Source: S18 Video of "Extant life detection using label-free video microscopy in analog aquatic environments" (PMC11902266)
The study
The authors take a field digital holographic microscope (405 nm laser, no dyes) to extreme watery and icy sites, and test whether motion, shape and optical properties can serve as signs of living microbes.

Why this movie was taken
It is the in situ recording from Barnes Spring 5 (BS5), a hyperalkaline, low-sodium spring at The Cedars, California, fed almost entirely by deep groundwater. The water is a natural mixed sample, with no stain and no added stimulus. There is one greyscale panel; it appears to be an amplitude or intensity image reconstructed from holograms, but the caption does not say which. Contrast comes from absorption and scattering. Rings and stripes can be optical interference. The red arrow was added by the authors to mark one object of interest. The number at top left appears to be the frame number (0 to 41). Every other original frame is kept, giving 7.5 frames per second, so about 5.5 s in all if played in real time. Scale bar 50 µm.

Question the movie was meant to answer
Does any object in this spring water move differently from what drift, sinking or floating, and Brownian motion would produce?

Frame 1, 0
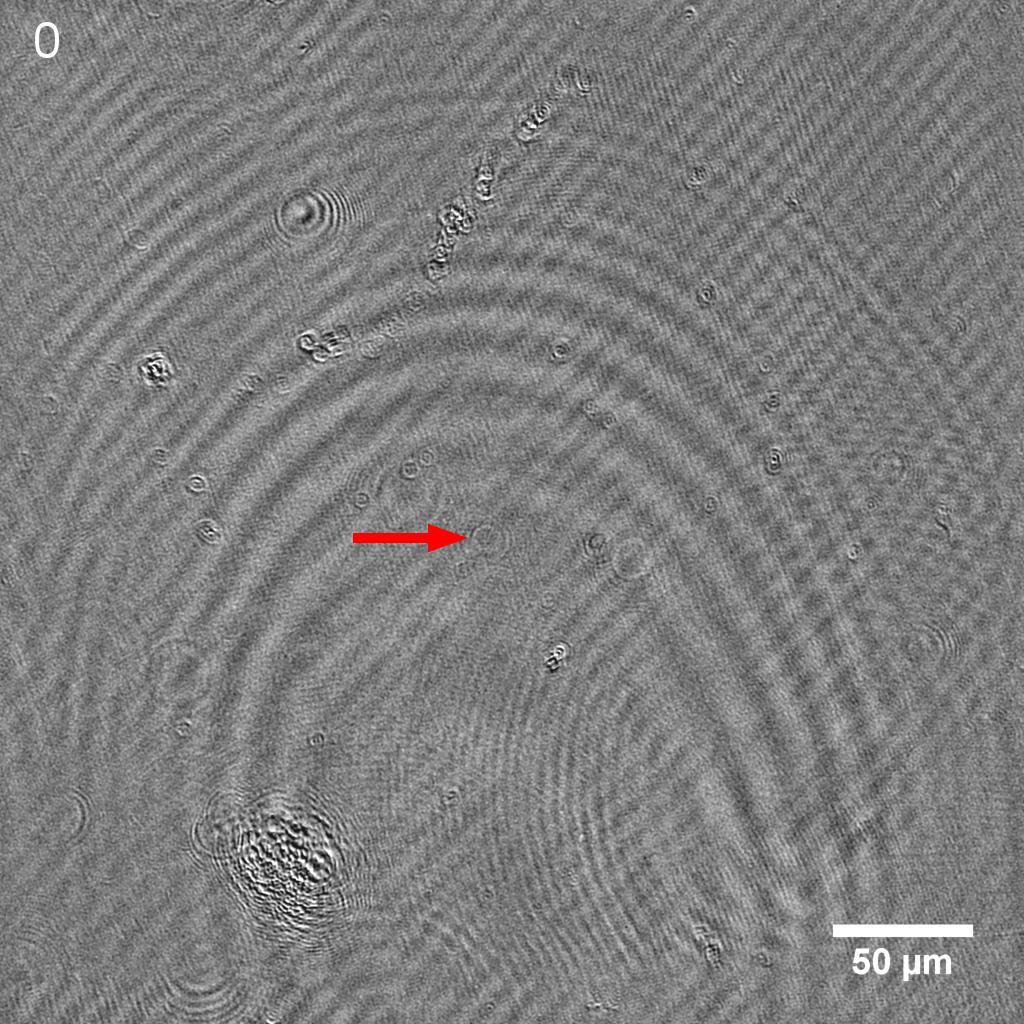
This is water from a deep-groundwater-fed spring, where any microbes must live at very high pH with little sodium. Elsewhere at The Cedars, water reacting with mantle rock (serpentinization) supplies hydrogen and methane but leaves electron acceptors and inorganic carbon scarce, so cells are sparse. Swimming is demanding here: most known flagellar motors run on protons or sodium ions flowing into the cell, yet outside protons are scarce and many alkaliphiles' substitute, sodium, is also low. Some motors elsewhere use potassium (PMC3457975) or calcium and magnesium (PMC4726428), and these waters are calcium-rich (PMC8513617). A swimmer would therefore suggest a cell still maintaining a usable ion gradient, though how is unknown.

The experiment asks whether any object leaves the shared path set by drift, sinking or floating. Brownian motion should carry a free micrometre-sized particle only about 3 µm in 5.5 s, whereas many swimming bacteria cover tens of micrometres.

At the start, the water holds scattered small particles, short strings of clumps and an aggregate roughly 40 µm across, which could be mineral precipitate, organic debris, cells or a mixture. The arrowed candidate is a faint, weakly scattering ring, consistent with a small or out-of-focus cell, but equally with a mineral grain; the ring's width is probably diffraction rather than body size. One frame cannot show motility, so nothing here is yet identifiable as alive.

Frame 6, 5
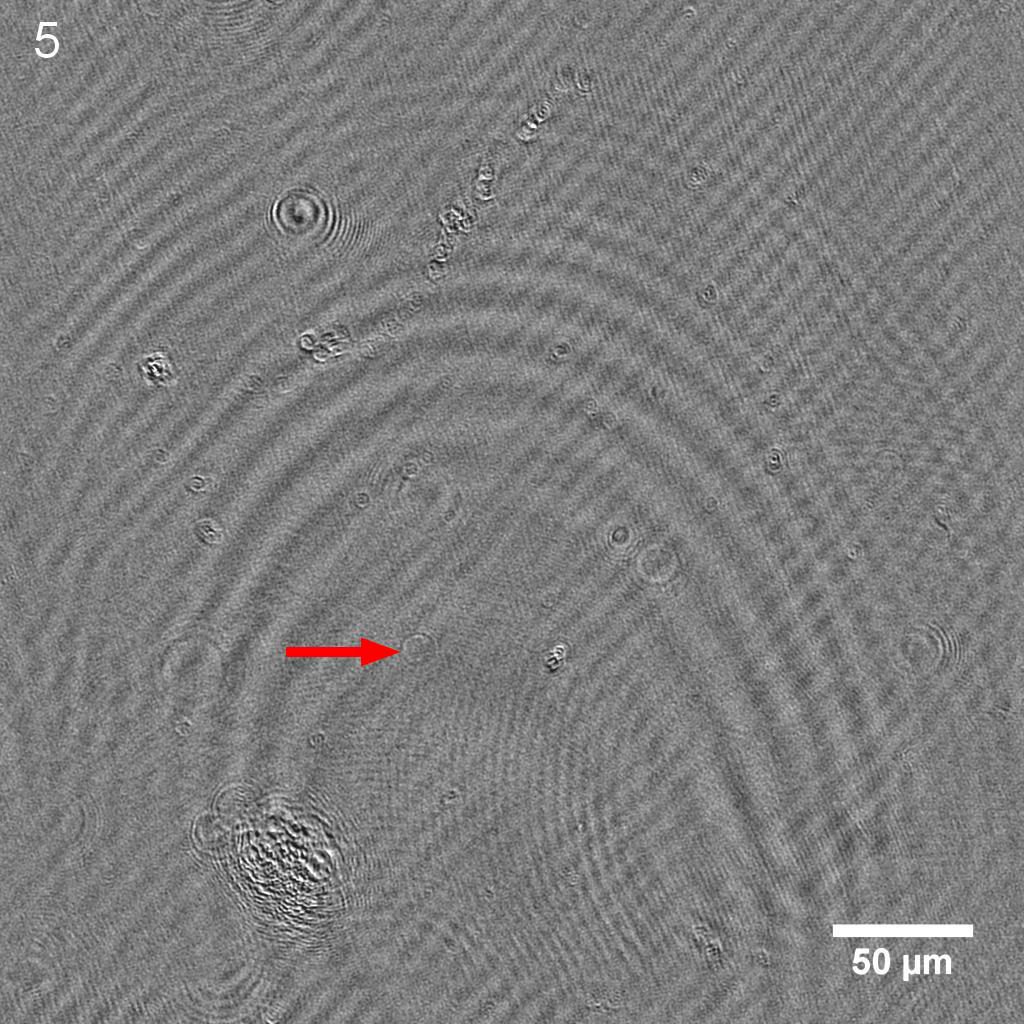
The arrowed object is very probably a living swimmer. It travels about 60 µm in half a second along a gently bending path, slowing from roughly 17–19 to 12–13 µm per frame, then reverses and retraces about 14 µm almost along its incoming line. At the stated frame rate that is about 90–140 µm/s, whereas Brownian motion would move it only about half a micrometre per frame.

Drift fits poorly too: most particles stay put, probably attached or settled, and two neighbouring rings to its right move together only about 9 µm the other way, probably carried by weak flow. A cell this small has no useful inertia, so its reversal implies that its propulsion changed direction. Elsewhere, polar-flagellated bacteria do this by switching motor rotation, but a small flagellate is also possible; no flagella are resolved. Its fluctuating ring suggests movement in depth, which would make these speeds underestimates. The ion powering it remains unknown.

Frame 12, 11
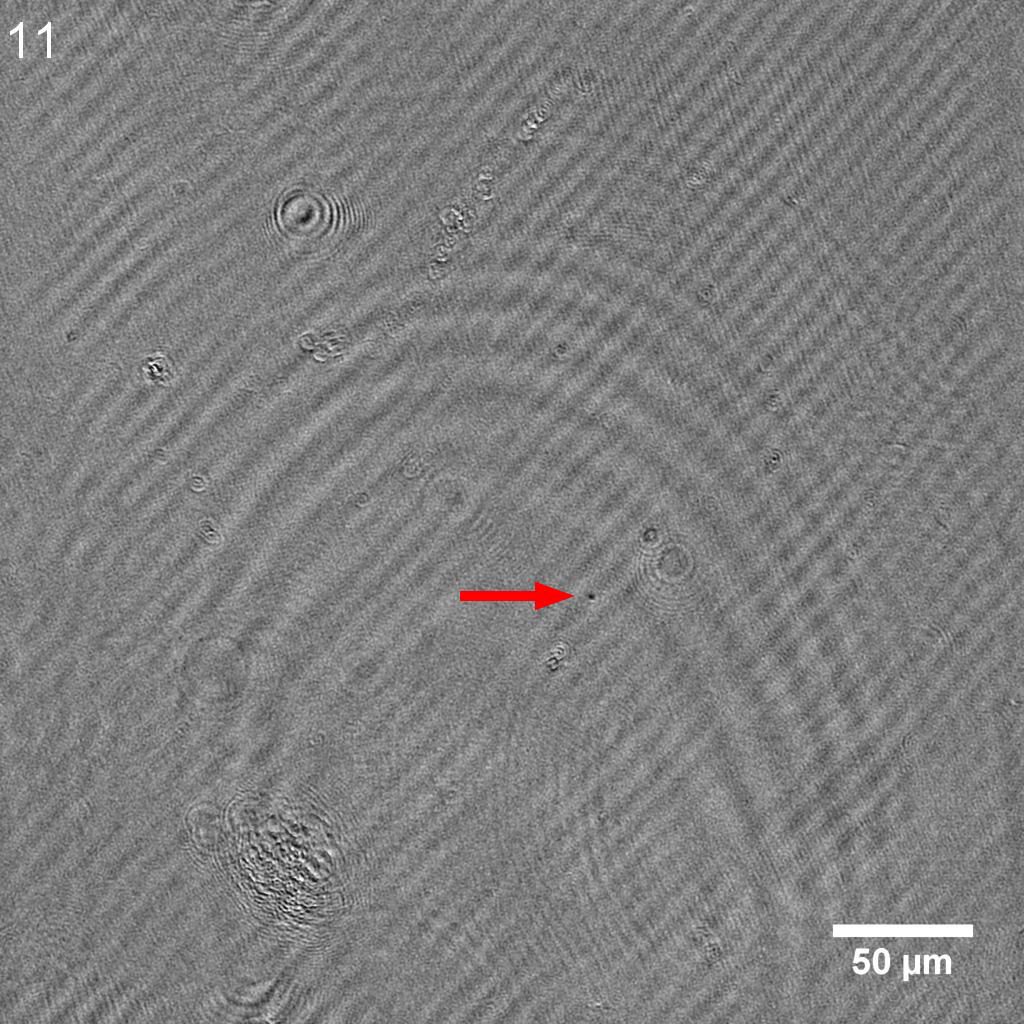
The living-swimmer reading grows stronger: the cell turns its reversal into a sustained run, covering about 64 µm in 0.8 s at roughly 9–13 µm per frame (70–100 µm/s). Its propulsion therefore keeps working after reversing, as expected if a flagellar motor can drive the cell both ways. Weak flow now pushes along its course, but the free rings nearby drift only about 5–11 µm, and attached particles stay put, so flow explains only a small part.

Around clock 9 the cell bends its course by about 30° without pausing. That could be flagellar steering, a nearby surface or rotational Brownian motion; it is not another reversal. The cell also changes depth: its diffraction ring shrinks to a compact dark spot as it nears focus, so its true speed is higher. The spot is only about 3 µm wide, near the resolution limit, which suits a bacterium but still allows a tiny flagellate.

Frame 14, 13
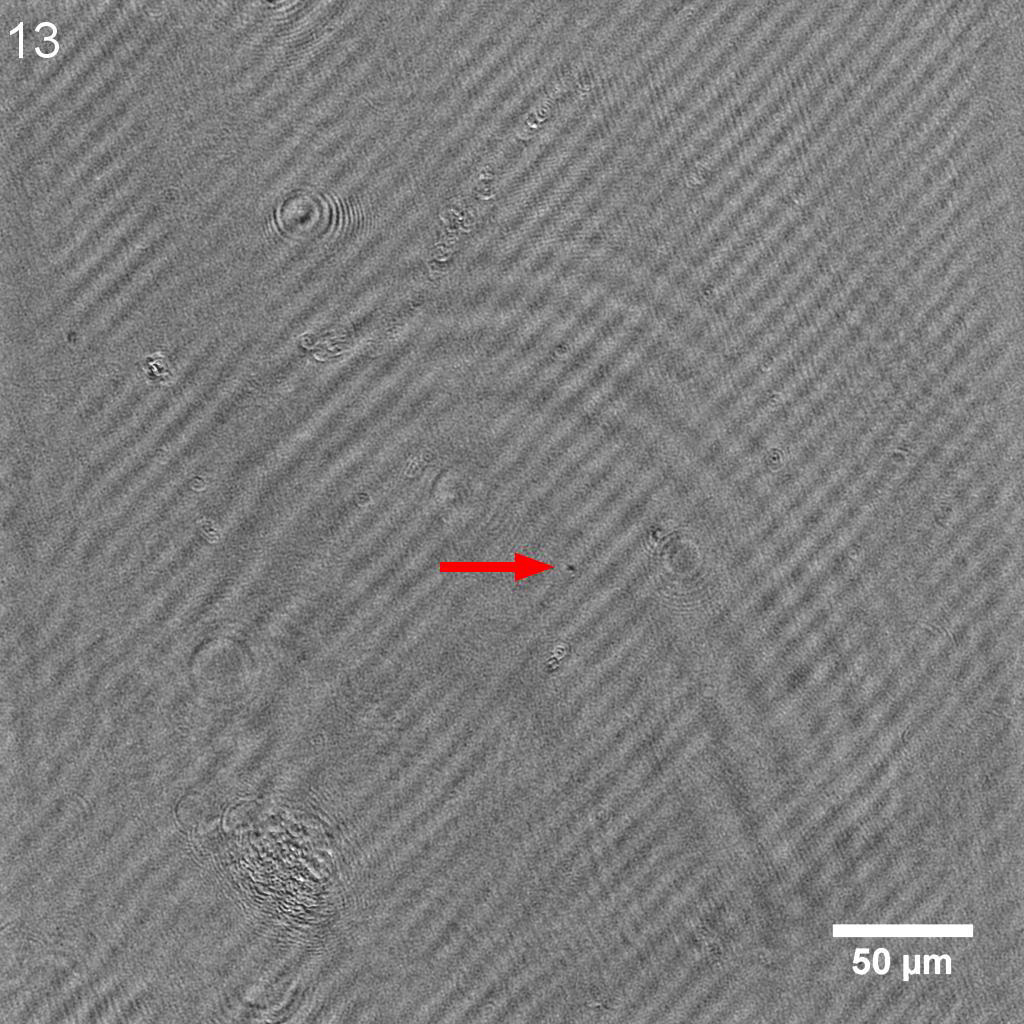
The cell probably reverses its propulsion a second time, about a second after the first. It advances only about 5 µm between clocks 11 and 12, then covers about 16 µm back toward the upper-left side of its course by clock 13 (about 120 µm/s). The short step suggests slowing, or a switch partway through the interval. Neighbouring free rings drift only 2–4 µm in the opposite sense over both frames, so flow cannot cause this return and even opposes it.

The cell returns about 40° off the line of the run before, rather than retracing it. Many polar-flagellated bacteria elsewhere alternate runs this way, reorienting at each switch. This step approaches the speed of the first run and exceeds the 9–13 µm per frame of the intervening one; some such bacteria swim at different speeds pushing and pulling, but one step cannot show that here. The spot now looks slightly elongated, hinting at a rod, though motion blur or defocus could do this.

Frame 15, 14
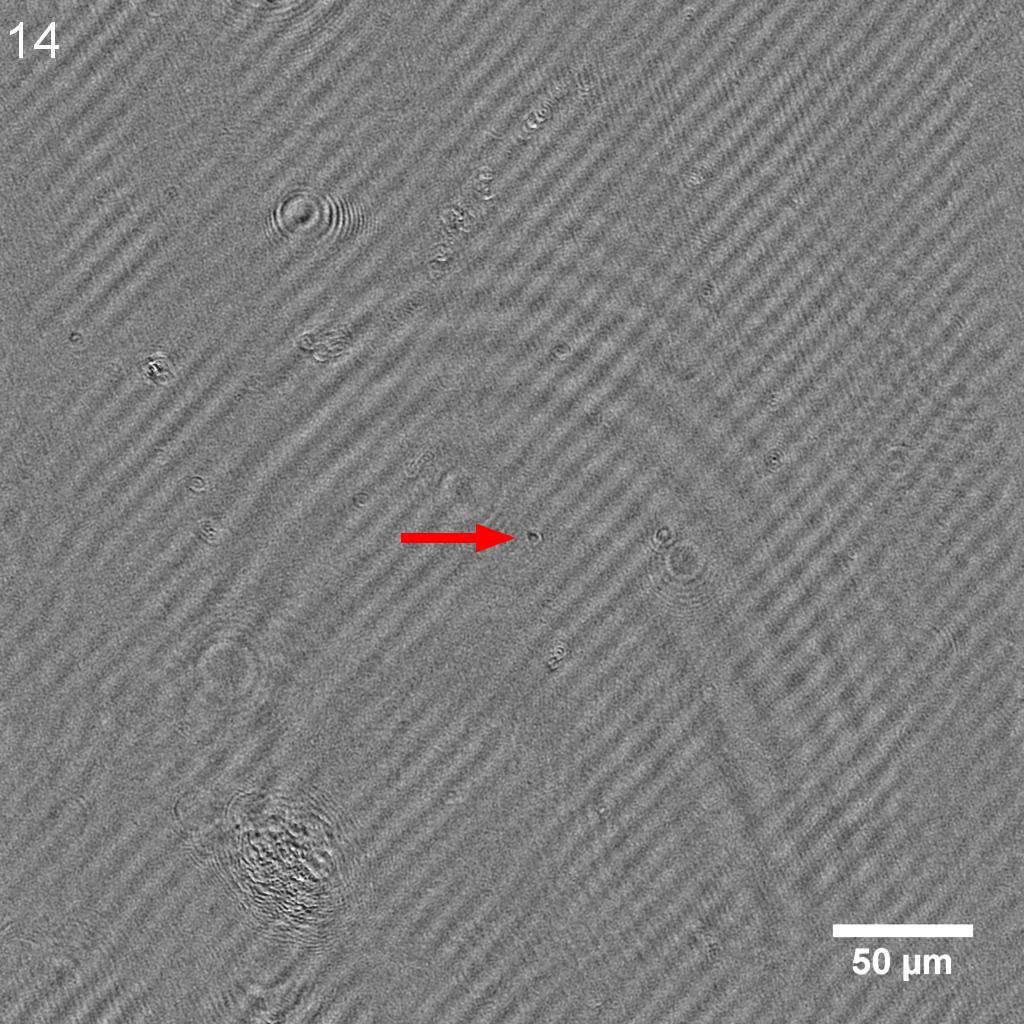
The cell sustains its new run, so the second reversal now looks real rather than a one-step wobble. It swims another 18 µm or so toward the upper left (about 135 µm/s), while neighbouring free rings drift only about 1–2 µm, mostly the opposite way, and attached clumps stay put. The cell is therefore overcoming the flow, and its motor can restore near-full thrust within a frame or two of switching.

Two successive steps of 16–18 µm, against 9–13 µm in the intervening run, look like unequal speeds in the two directions. Much of that gap comes from depth: the cell's ring pattern implies that it approached focus by roughly 7 µm per frame during the slower run, which raises its true speed to about 14 µm per frame. Correcting for flow widens the gap again slightly, since the slower run went with the current, so a modest push–pull difference remains possible.

The cell's compact spot opens into a small ring with a dark edge, probably because the cell is leaving focus, not because its body is changing. The hint of a rod shape cannot be tested here.

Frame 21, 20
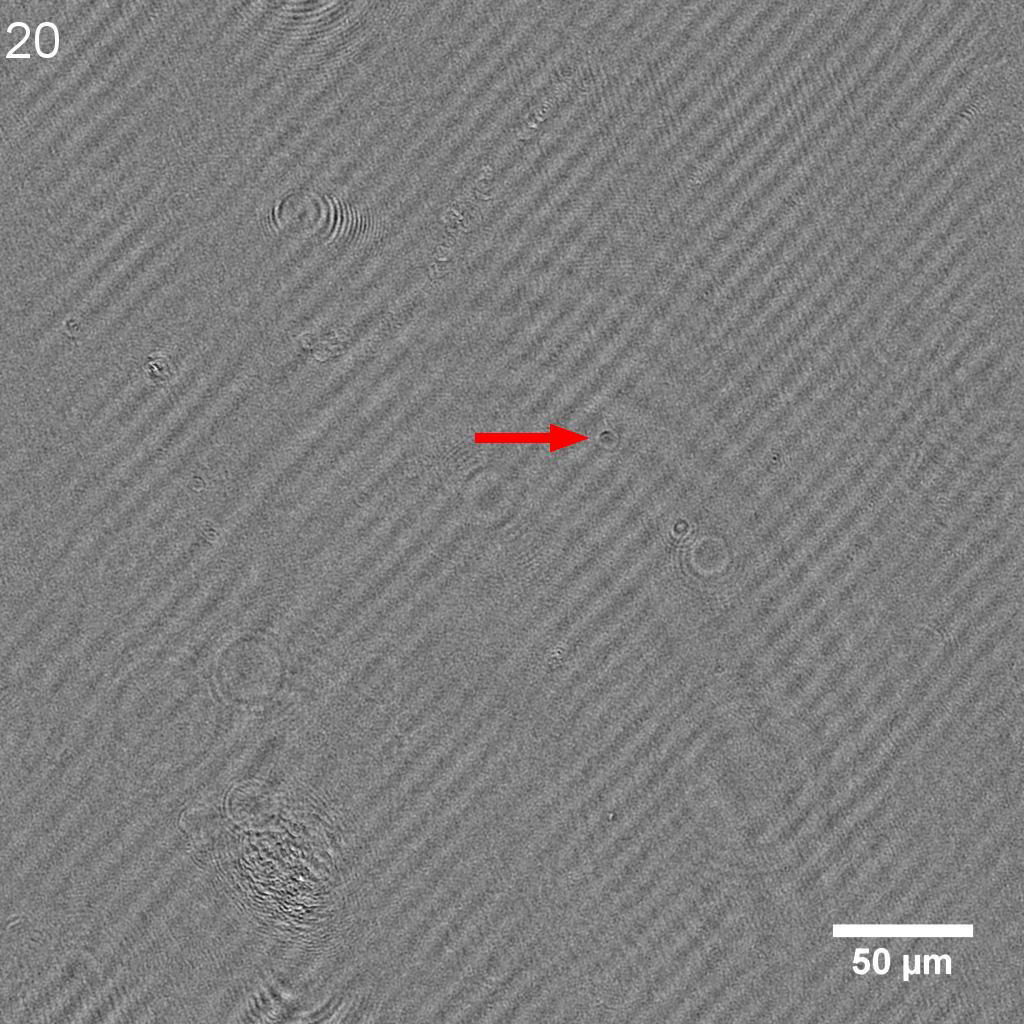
The cell reverses a third time. It swims about 16 µm further toward the upper left, nets only about 3 µm between clocks 15 and 16, then heads right by about 16 µm in the next frame. A motor switch within that short interval would make forward and backward travel nearly cancel, so the cell need not have stopped. It leaves about 35° off its incoming line, then curves upward by about 50° over the next three steps, through flagellar steering, a nearby surface or rotational diffusion. Free rings drift only about 1–2 µm per frame rightward, too little to explain this run.

The run lasted roughly half a second, against about a second for the one before, so switching is irregular, as in many bacteria elsewhere. The new run slows from about 16 to 10 µm per frame (120 to 75 µm/s), much as the first run did. This weakens my earlier idea of two fixed, direction-dependent speeds: thrust may decline within a run, or the cell may tilt in depth.

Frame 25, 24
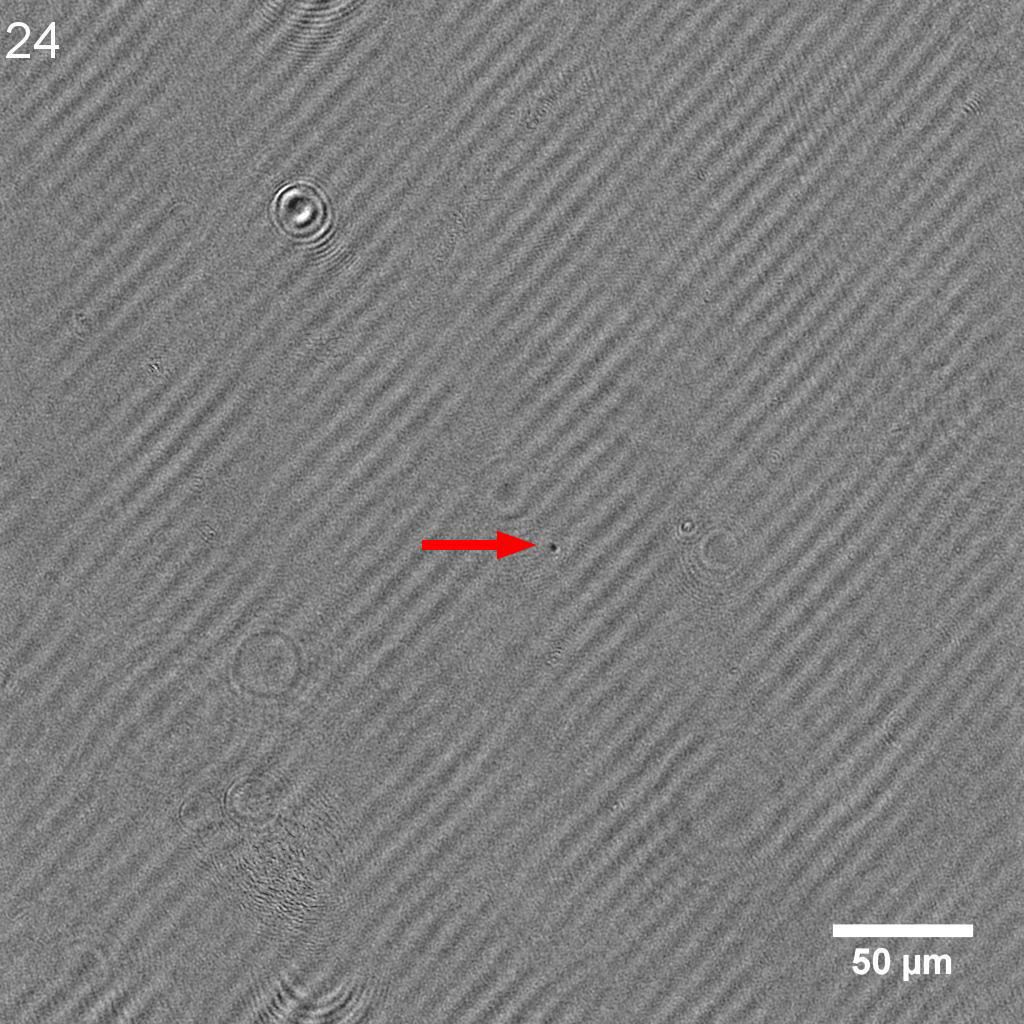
The cell reverses a fourth time. It nets only about 5 µm between clocks 20 and 21, probably because its motor switched partway through, then swims 12–15 µm per frame (90–110 µm/s) roughly back down its upward course, curving about 25–30° leftward in the last step. Free rings drift only about 1–2 µm per frame rightward, so flow cannot produce this run and partly opposes it.

The previous run lasted roughly 0.6 s, so successive runs of about 1, 0.5 and 0.6 s fit irregular motor switching. This run's speed falls between those of earlier runs and shows no steady decline, supporting neither two fixed speeds nor fading thrust as a rule.

The cell also swims back toward the focal plane, from roughly 30 µm away at the reversal to a compact dark spot. Free rings keep their size, so the plane itself stayed still and the sharpening reports depth motion. Attached clumps fade meanwhile, probably because the recording's static background is subtracted, not because they leave focus.

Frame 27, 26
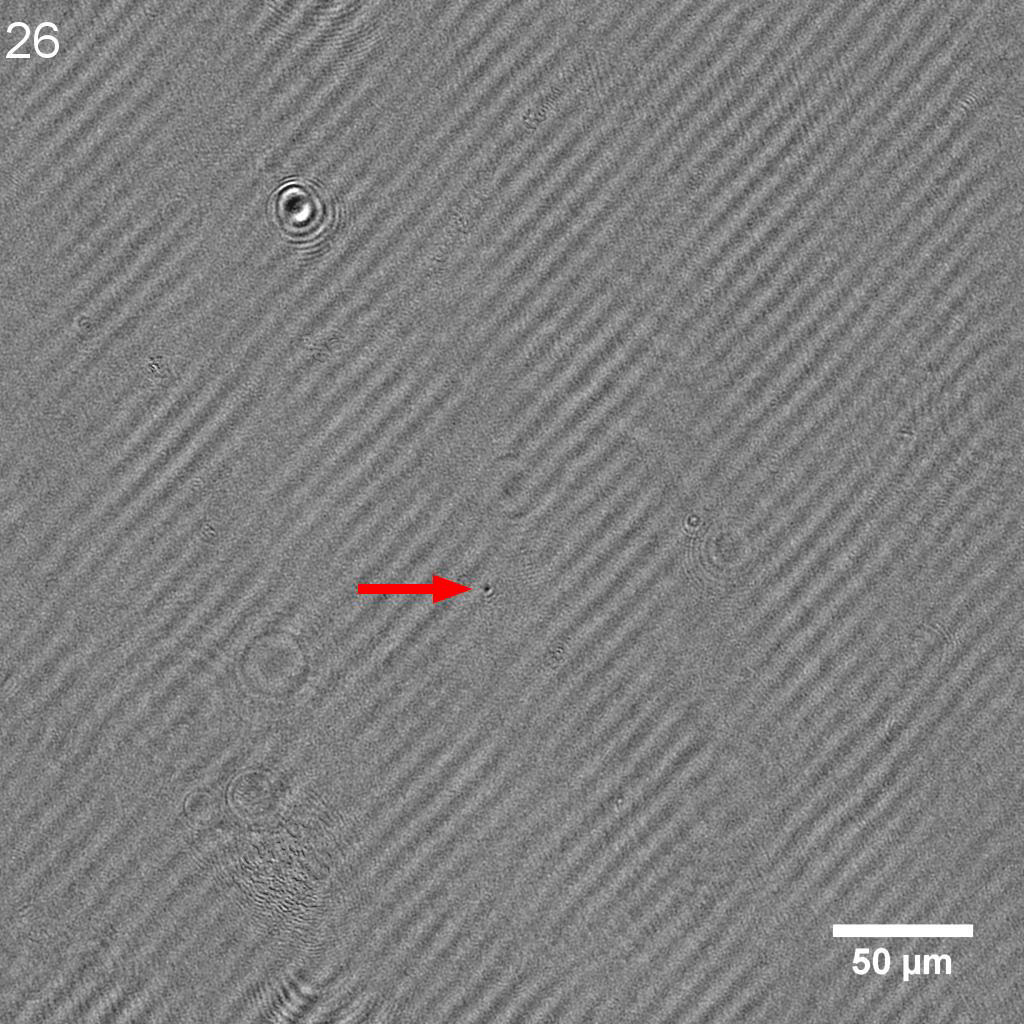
The cell continues its fourth-reversal run without switching again, swimming about 16 µm down and leftward, then about 12 µm more nearly straight left (roughly 120, then 90 µm/s). Free rings nearby drift about 3 µm rightward over both frames, so the cell is still propelling itself against the flow.

Its heading turns another 30° or so, in the same sense as the bend just before clock 24. Repeated turning one way hints at steady curving, perhaps from a flagellum pushing off-axis or swimming near a surface, more than random rotation, though two bends cannot settle it. The curve also broadly mirrors the previous run, which went right and then up. A reversed flagellar motor could drive a cell back along such an arc with its turning sense flipped.

The cell stays a compact spot, but that places it only within about 10–15 µm of the focal plane. Tilt alone would need about 10 µm of depth change to explain this slowing, so a slight tilt and reduced swimming speed both remain possible.

